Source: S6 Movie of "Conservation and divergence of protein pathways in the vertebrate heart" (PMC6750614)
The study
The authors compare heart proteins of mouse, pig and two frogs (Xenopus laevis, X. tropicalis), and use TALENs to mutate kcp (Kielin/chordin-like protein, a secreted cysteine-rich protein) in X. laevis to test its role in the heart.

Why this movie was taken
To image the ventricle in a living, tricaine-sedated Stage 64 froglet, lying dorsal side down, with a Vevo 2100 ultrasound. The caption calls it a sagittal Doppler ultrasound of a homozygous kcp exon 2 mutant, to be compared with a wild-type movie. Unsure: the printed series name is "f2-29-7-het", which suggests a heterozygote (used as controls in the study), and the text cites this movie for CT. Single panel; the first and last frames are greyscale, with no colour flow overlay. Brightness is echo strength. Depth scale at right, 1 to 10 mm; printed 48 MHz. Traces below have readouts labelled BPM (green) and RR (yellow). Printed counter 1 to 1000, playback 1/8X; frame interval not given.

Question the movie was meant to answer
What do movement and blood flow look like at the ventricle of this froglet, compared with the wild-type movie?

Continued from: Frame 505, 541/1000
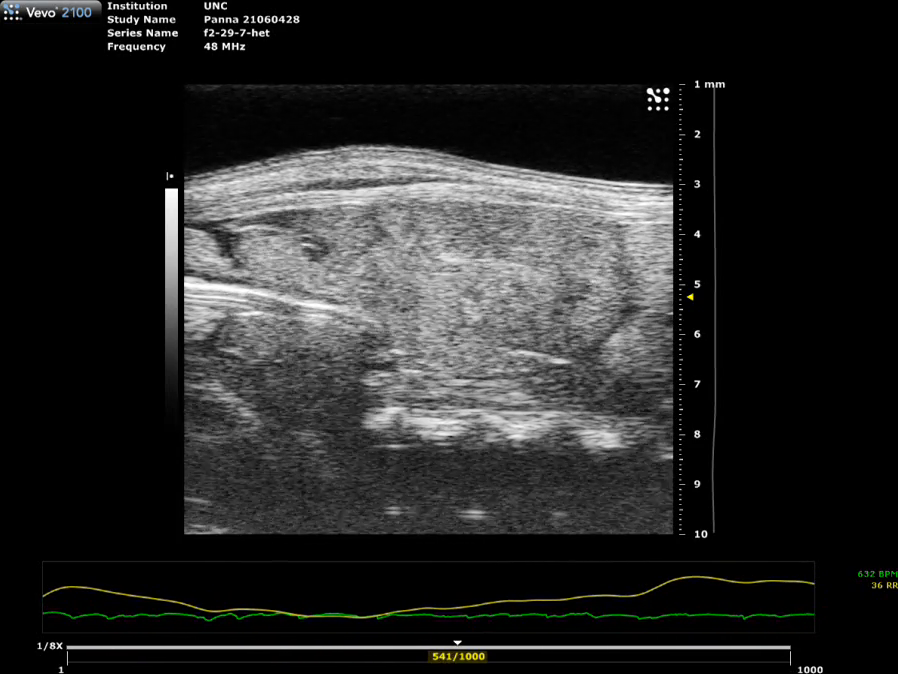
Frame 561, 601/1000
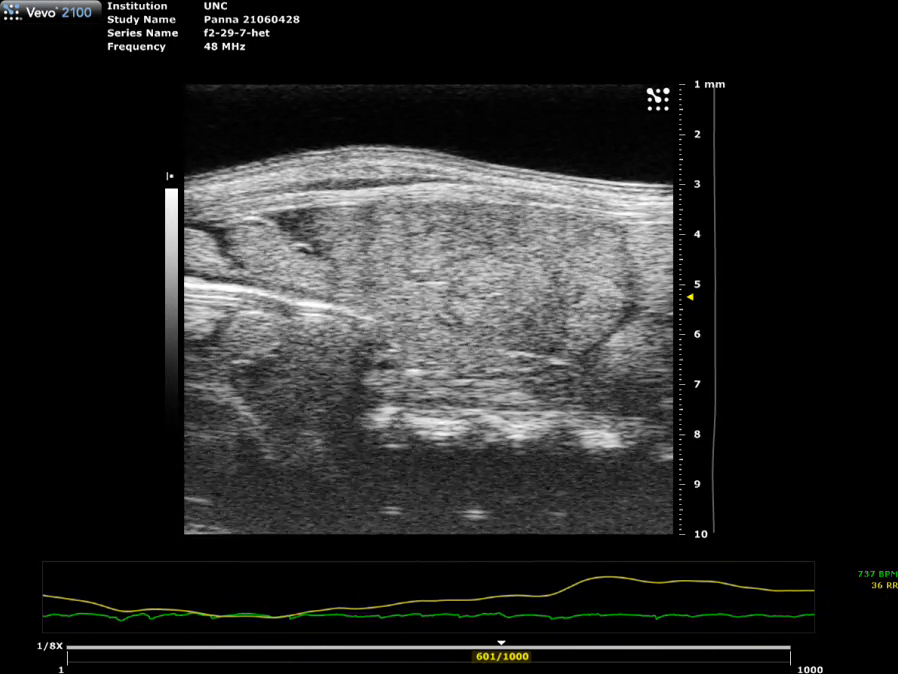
The heart is in the slow stretch of its third recorded cycle, and the lobe beside the rounded body fills out while the deep border rests. That lobe brightens by about a tenth between counts 541 and 601, as it did one cycle ago, which suits echogenic blood entering the ventricle. The superficial cleft starts to reopen by about count 562 and is wide and dark by 601, as it was near 371. The thin deep line holds its tilt near 6.4 mm, so its quiet phase also recurs.

The seam along the flank grows faint by about 592 to 601, while the groove over the dome of the rounded body stays clear, as at the same stage of the previous cycle. So the flank swells against its neighbour as the cleft opens on the other side. That suits filling with some rotation, though chamber boundaries turning into view remain possible; the mass shows no inward squeeze.

The streak near 4.5 mm fades after about 562. Having held its place for some 30 counts, it still looks more like a trabecular or valve surface than passing blood. Flow direction remains unmeasured.

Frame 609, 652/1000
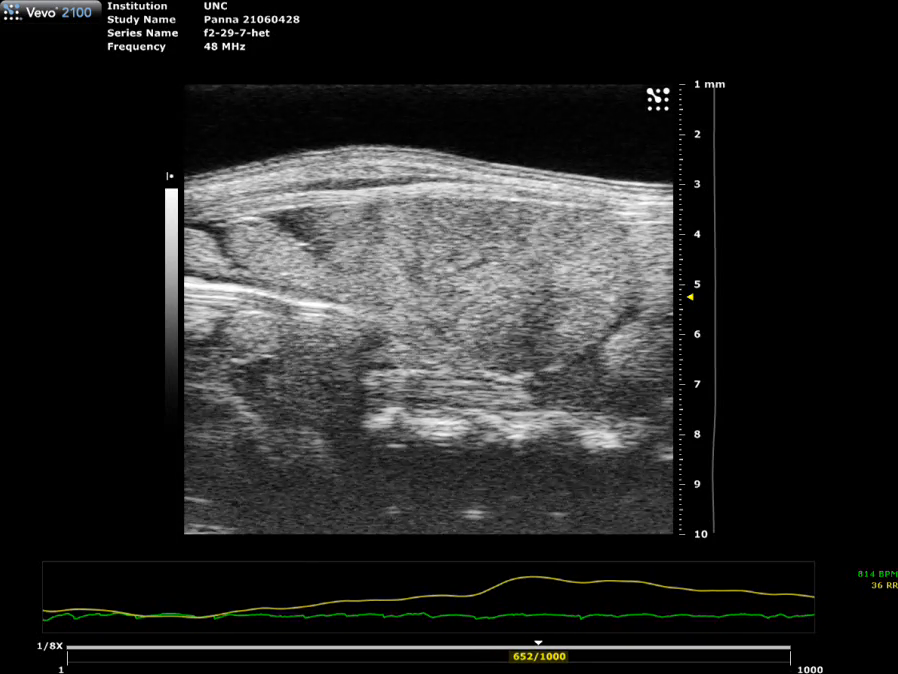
The heart leaves its slow stretch and enters the fast phase for the third time. The deep line keeps its tilt until about count 618, lies flatter and slightly deeper by 626, and sinks to about 6.7 mm by 635 and 6.85 mm by 652, dimming as it goes. By 643 a fainter edge slopes up toward the rounded body, still present at 652. The same steps came about 242 counts earlier, near 384 to 410, so the transition recurs with each beat.

The border does not move as one. Its middle sinks by nearly 0.4 mm, away from the body wall, while the part nearer the rounded body sinks much less, so the line swings into the slope. The speckled space behind the middle closes as it sinks. That speckle has not matched from one beat to the next, as expected of moving blood, so a last push of atrial blood into the ventricle is a likely cause; early contraction twisting the ventricle, or rotation through the plane, could also do it.

Inside the mass, even speckle breaks into patches and dark bands by 643, probably trabeculae rearranging. The superficial border still shows no inward squeeze, and flow direction remains unmeasured.

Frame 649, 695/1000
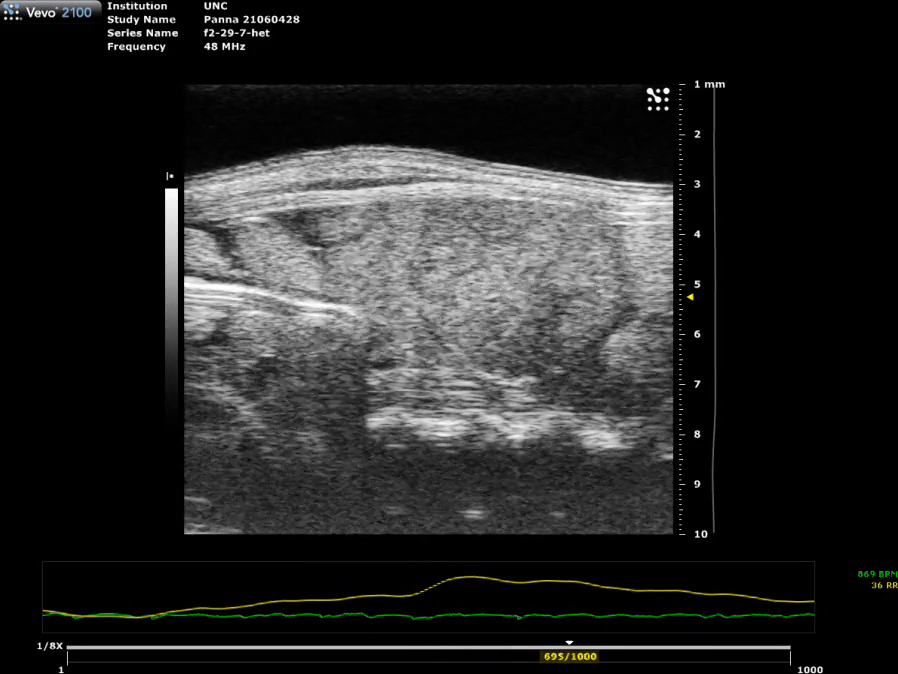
The heart carries its fast phase from the deep border into the muscle mass and the flank, as it did one cycle ago. The sloping deep edge lasts to about count 673, is only fragments by 682 to 686, and is lost by 695. A seam along the flank above the rounded body emerges by about 682 and outlines a convex border. These steps follow those near 202, and again near 438 to 444, by whole cycles of about 242 counts, so the beat repeats closely.

The flank draws in by 0.1 to 0.2 mm and its lobe loses nearly a tenth of its echo, while the dark zone beside the rounded body broadens. Inside the mass, patches and oblique bands hold until about 686, then break into finer speckle by 695. Trabeculae tightening and displacing echogenic blood as the flank draws in would account for this together; the spongy wall twisting through the plane could do much of it. The superficial border still shows no clear squeeze, and flow direction is unmeasured.

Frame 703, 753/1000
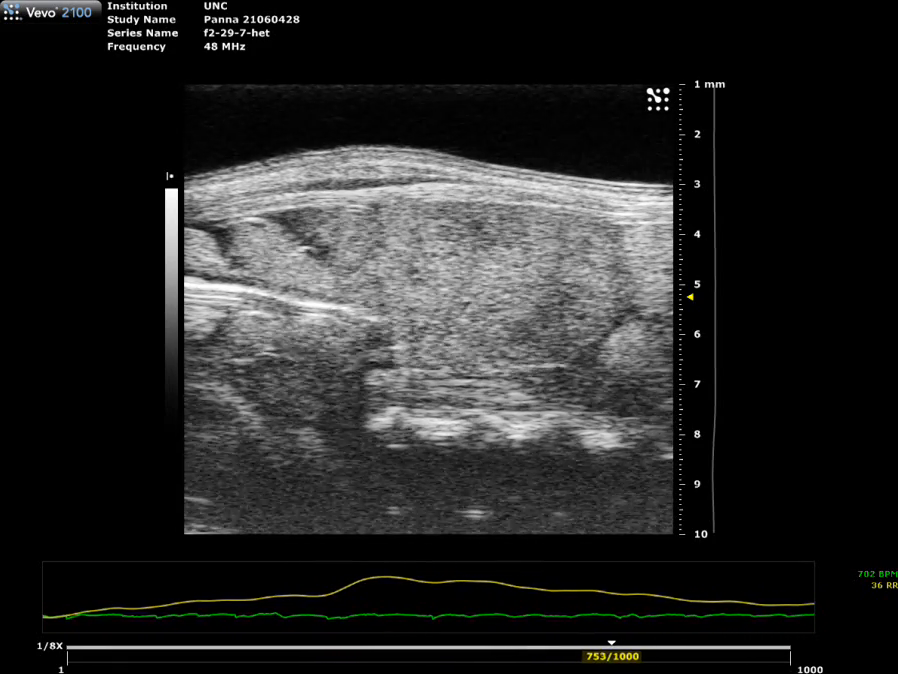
The heart appears to finish its third recorded cycle and return to its resting shape. The deep dark zone beside the rounded body stays broad from about count 703 to 725, then starts to fill with speckle by 753, while the deep border rises from about 6.9 to 6.65 mm and its line brightens, first in short pieces at about 742. The same steps came at 459 to 508, again about 242 counts earlier.

Amphibian blood is strongly echogenic (PMC9705478), so muscle emptied of blood would look darker and refilling would brighten it. Both the deep corner and the flank lobe above the rounded body are at their dimmest here, though the rest of the mass changes little. That fits a spongy ventricle at the end of contraction. Speckle then returns behind the deep border before the lobe brightens, as if an atrium fills first; a change in viewing plane could still explain part of it.

The inner end of the bright oblique interface reappears from about 714, and the superficial cleft sharpens by 753, as in the previous cycle, so the heart probably shifts off it as this phase ends. Flow direction remains unmeasured.

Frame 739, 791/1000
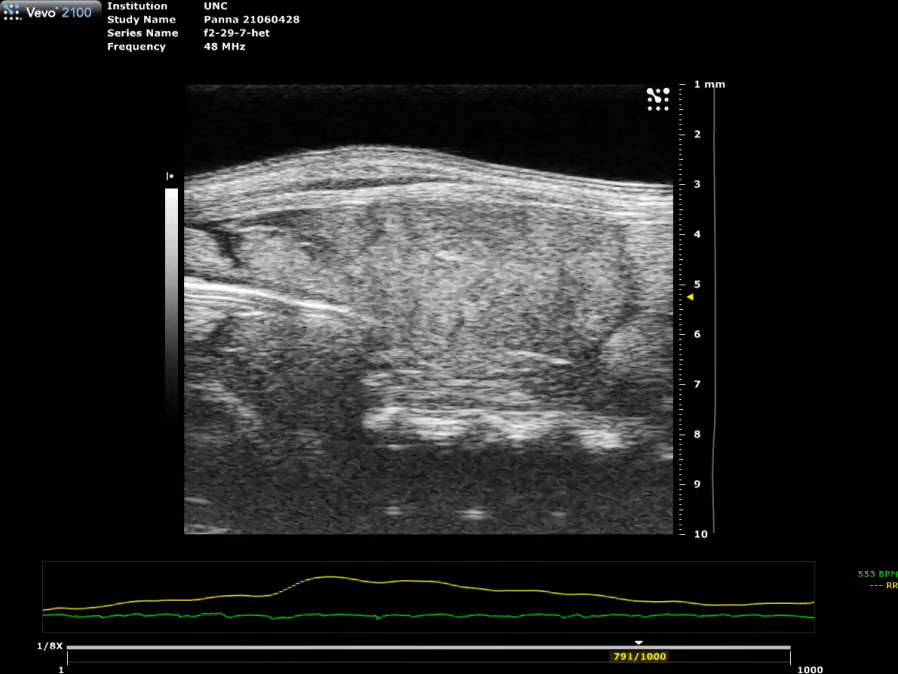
The heart starts its fourth recorded cycle by repeating the early displacement: its deep border moves first and the superficial cleft closes after it. The thin deep line brightens, tilts and rises from about 6.7 to 6.4 mm by count 766 to 772, then nearly stops. The cleft narrows from about 766, leaving only a faint pocket near 4.2 mm by 791. Both steps came about 240 counts earlier, so the order as well as the timing recurs.

A ventricle pushed or rotated toward the body wall, perhaps by a filling atrium behind it, would explain this order; ventricular filling could add to it.

The streak near 4.5 mm reappears by about 772, at the same depth and stage as before. That return favours a fixed trabecular surface turning to face the beam over passing blood. The curved seam around the rounded body also sharpens again, probably a chamber border or pericardial space.

The BPM readout falls from 702 to 553 with no matching change in the cycle's timing, so it is not following this heart. Flow remains unmeasured.

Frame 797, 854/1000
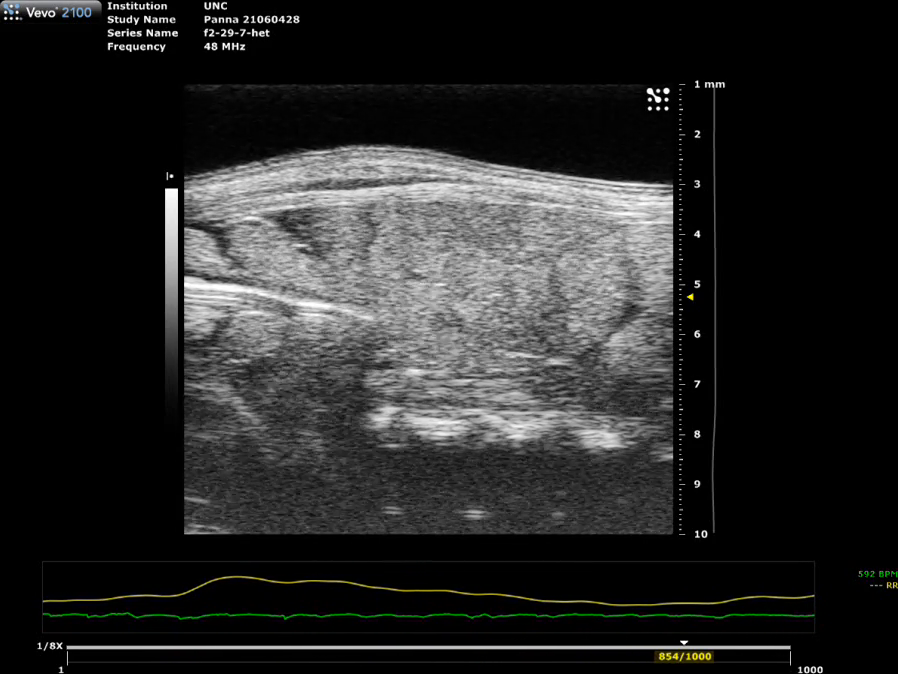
The heart passes through the slow stretch of its fourth recorded cycle, moving mainly at its superficial edge. The cleft under the body wall starts to reopen by about count 802 to 811 and is wide and dark by 843 to 854, matching 562 to 601 about 240 counts earlier. The thin deep line meanwhile keeps its tilt near 6.4 mm.

Because the cleft opens while that border rests, the ventricle is not simply dropping back as one piece, and my early link between cleft opening and a sinking deep border does not hold. A neighbouring chamber or vessel emptying beside the cleft, or the heart pivoting about its deep side, would fit better. The inner end of the bright oblique interface also becomes visible farther inward from about 824, as if tissue slides off it.

The streak near 4.5 mm fades after about 811, again on schedule, as expected of a trabecular surface turning away from the beam. The speckle stays fairly even, with no squeeze of the whole mass, and flow remains unmeasured.

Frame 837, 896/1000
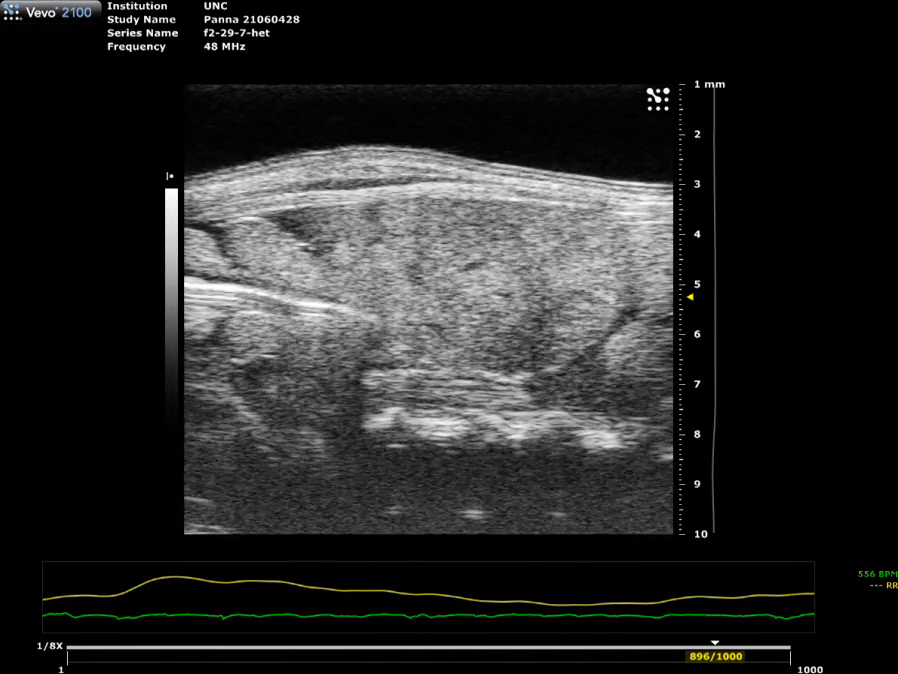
The heart leaves its slow stretch and enters the fast phase for the fourth time. The thin deep line flattens and sinks by about count 866, dims near 6.7 mm by 875 and lies at about 6.85 mm by 896, and an edge slopes up toward the rounded body from 884. Each step follows its predecessor by about 242 counts, so the beat looks regular, with no sign of a dropped or early one.

The deep border moves first, and the speckled space behind it closes while the lobe beside the rounded body becomes brightest, near 886. The muscle mass then breaks into patches at 875 to 884, briefly forms a rounded whorl near 5 mm at about 888, and blurs by 896. Atrial contraction finishing ventricular filling, then the ventricle starting to contract, would give this order. The whorl could be swirling blood or trabeculae twisting through the plane, and it is too brief to tell.

The dark zone beneath the sloping edge widens, possibly pericardial space or a neighbouring vessel. The superficial border still shows no squeeze, and flow direction remains unmeasured.

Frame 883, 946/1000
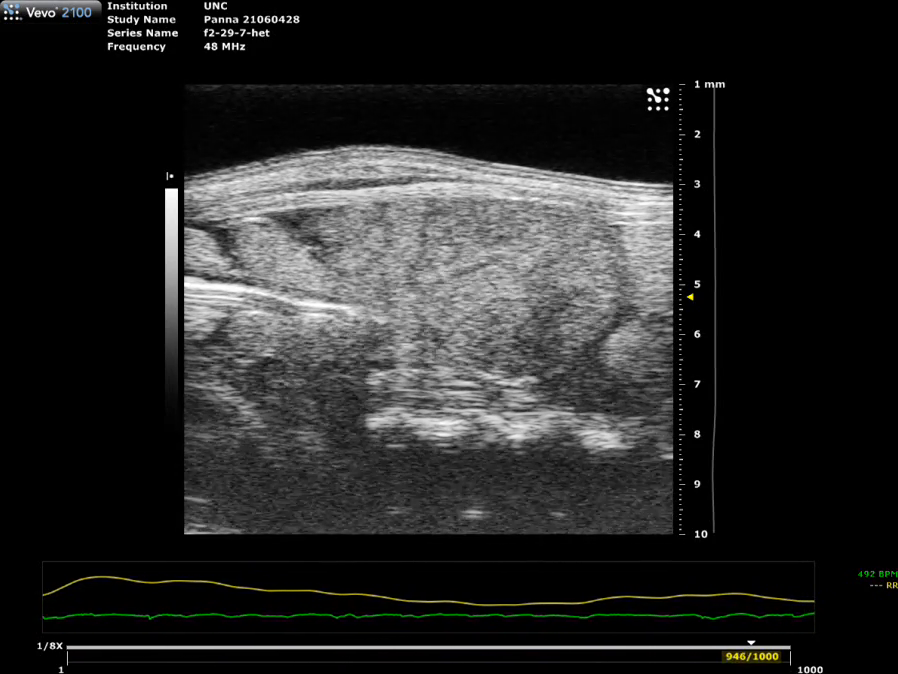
The heart carries its fast phase from the deep border into the muscle mass and flank for the fourth time. The sloping deep edge shortens from count 905, is a fragment by 922 to 931 and is lost by 937. Meanwhile a seam emerges above the rounded body from about 914 and by 946 outlines a convex flank. Both steps come about 240 counts after their counterparts near 682 to 695, so the phase keeps its order and pace.

Inside the mass, a rounded patch near 5 mm, bordered by a dark band, holds its place from 905 to about 922, then blurs into fine oblique streaks by 946. That persistence favours trabeculae over swirling blood for the whorl I could not place at 896. The spongy wall is probably tightening or twisting as the flank frees itself from its neighbour, and the deep dark zone broadens alongside. The superficial border still shows no inward squeeze, so ejection remains a guess and flow direction unmeasured.

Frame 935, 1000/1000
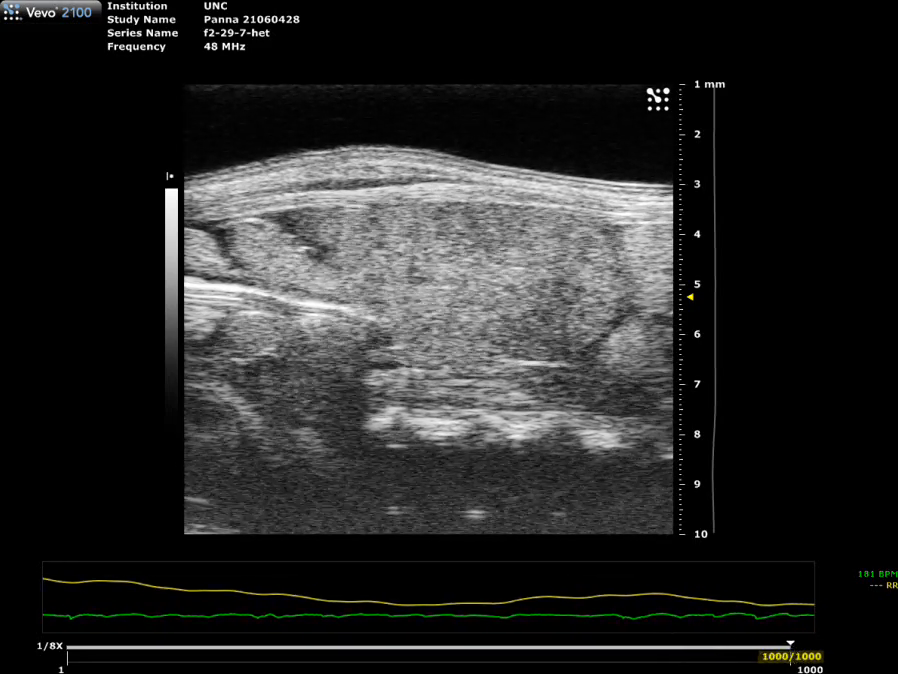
The heart appears to complete its fourth recorded cycle and return to its starting shape. The deep dark zone beside the rounded body stays broad to about count 982, then begins to fill with speckle by 1000. The deep border rises from about 6.9 to 6.6 mm, its line brightening in short pieces at 991 and longer by 1000. This rise comes about 242 counts after the one near 750, the same interval as in the earlier cycles to within about one percent, so the heart neither slows nor skips.

Speckle returns behind the deep border while the lobe beside the rounded body is still dim, as in every cycle. That order fits an atrium filling behind a ventricle that has just emptied, though rotation back into the plane is not excluded. The inner end of the bright oblique interface reappears from about 956, as in earlier cycles.

The movie thus shows a regular, repeating beat, but no measured flow direction, ejection or true rate. With the genotype uncertain, it cannot by itself show an effect of kcp loss.

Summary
The frog ventricle is a spongy pump: trabeculae squeeze blood from the spaces between them, then relax as the atria refill them. In this sedated froglet, the mass beneath the ventral body wall, probably ventricle with blood-filled atria, repeats one sequence every 242 counts. Early in each cycle the deep border rises about 0.5 mm toward the body wall, from 6.9 to 6.4 mm, as speckle fills the space behind it; the superficial cleft then narrows (best seen at 508-541 and 753-791). In a slow stretch the border rests near 6.4 mm while the lobe beside the rounded neighbouring body brightens and swells outward and the cleft reopens (311-371, 541-601, 791-854). A fast phase follows: the border sinks back and the space behind it closes (from about 142, 384, 626 and 866). The lobe then dims by about a tenth and draws in 0.1 to 0.2 mm (176-226, 410-451, 652-695, 896-946). The simplest reading is atrial filling, ventricular filling, atrial emptying, then ventricular contraction, but it is provisional. The body wall moves by less than about 0.01 mm, so breathing is an unlikely driver.

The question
The movie answers this partly for movement and only indirectly for blood flow. Movement is local, ordered and very regular: successive beats differ by about one percent, with none dropped or early. The flank draws in with each beat, but no even inward squeeze of the whole outline appears, so ejection and filling volume are unmeasured. There is no colour overlay, so flow direction and speed are unknown, and without the frame interval so is the rate.

The comparison movie captioned wild type is also greyscale. Its heart repeats every 214 counts with the traces scrolling at the same pace, so it probably beats about 13 percent faster. Its ventricle visibly shrinks and darkens while the bright neighbouring chambers fill and a dark gap opens under the body wall. But its printed series name is "f2-29-8 null" and this one's is "f2-29-7-het", the opposite of the captions, as if the two were swapped. With one animal each, cut in different planes, no kcp effect can be concluded.

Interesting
1. The deep border moves before the superficial cleft closes in each cycle, as the space behind it fills with speckle that does not repeat from beat to beat, unlike the body wall. An atrium filling behind the ventricle and displacing it would explain this. The order is secure, the cause moderately so. In the comparison movie the neighbouring chambers fill as the ventricle starts to contract, which would instead put contraction early in this cycle. Simultaneous ECG and colour Doppler in two planes would decide.

2. A streak near 4.5 mm appears at the same stage of all four cycles (about 50-90, 290-330, 530-565 and 772-815) and holds its place. It is probably a trabecular or valve surface turning toward the beam, with moderate confidence. Speckle tracking, then histology of the same heart, could identify it and show whether kcp mutants differ in trabecular arrangement.

3. The flank lobe and the deep corner beside the rounded body darken late in each cycle, then brighten. Amphibian blood is strongly echogenic (PMC9705478), and the ventricle in the comparison movie darkens as it visibly contracts, so blood leaving the trabecular spaces is a likely cause; a change of plane could contribute. Confidence is moderate. A dark contrast such as injected saline, or ECG-gated 3D ultrasound, would test it.

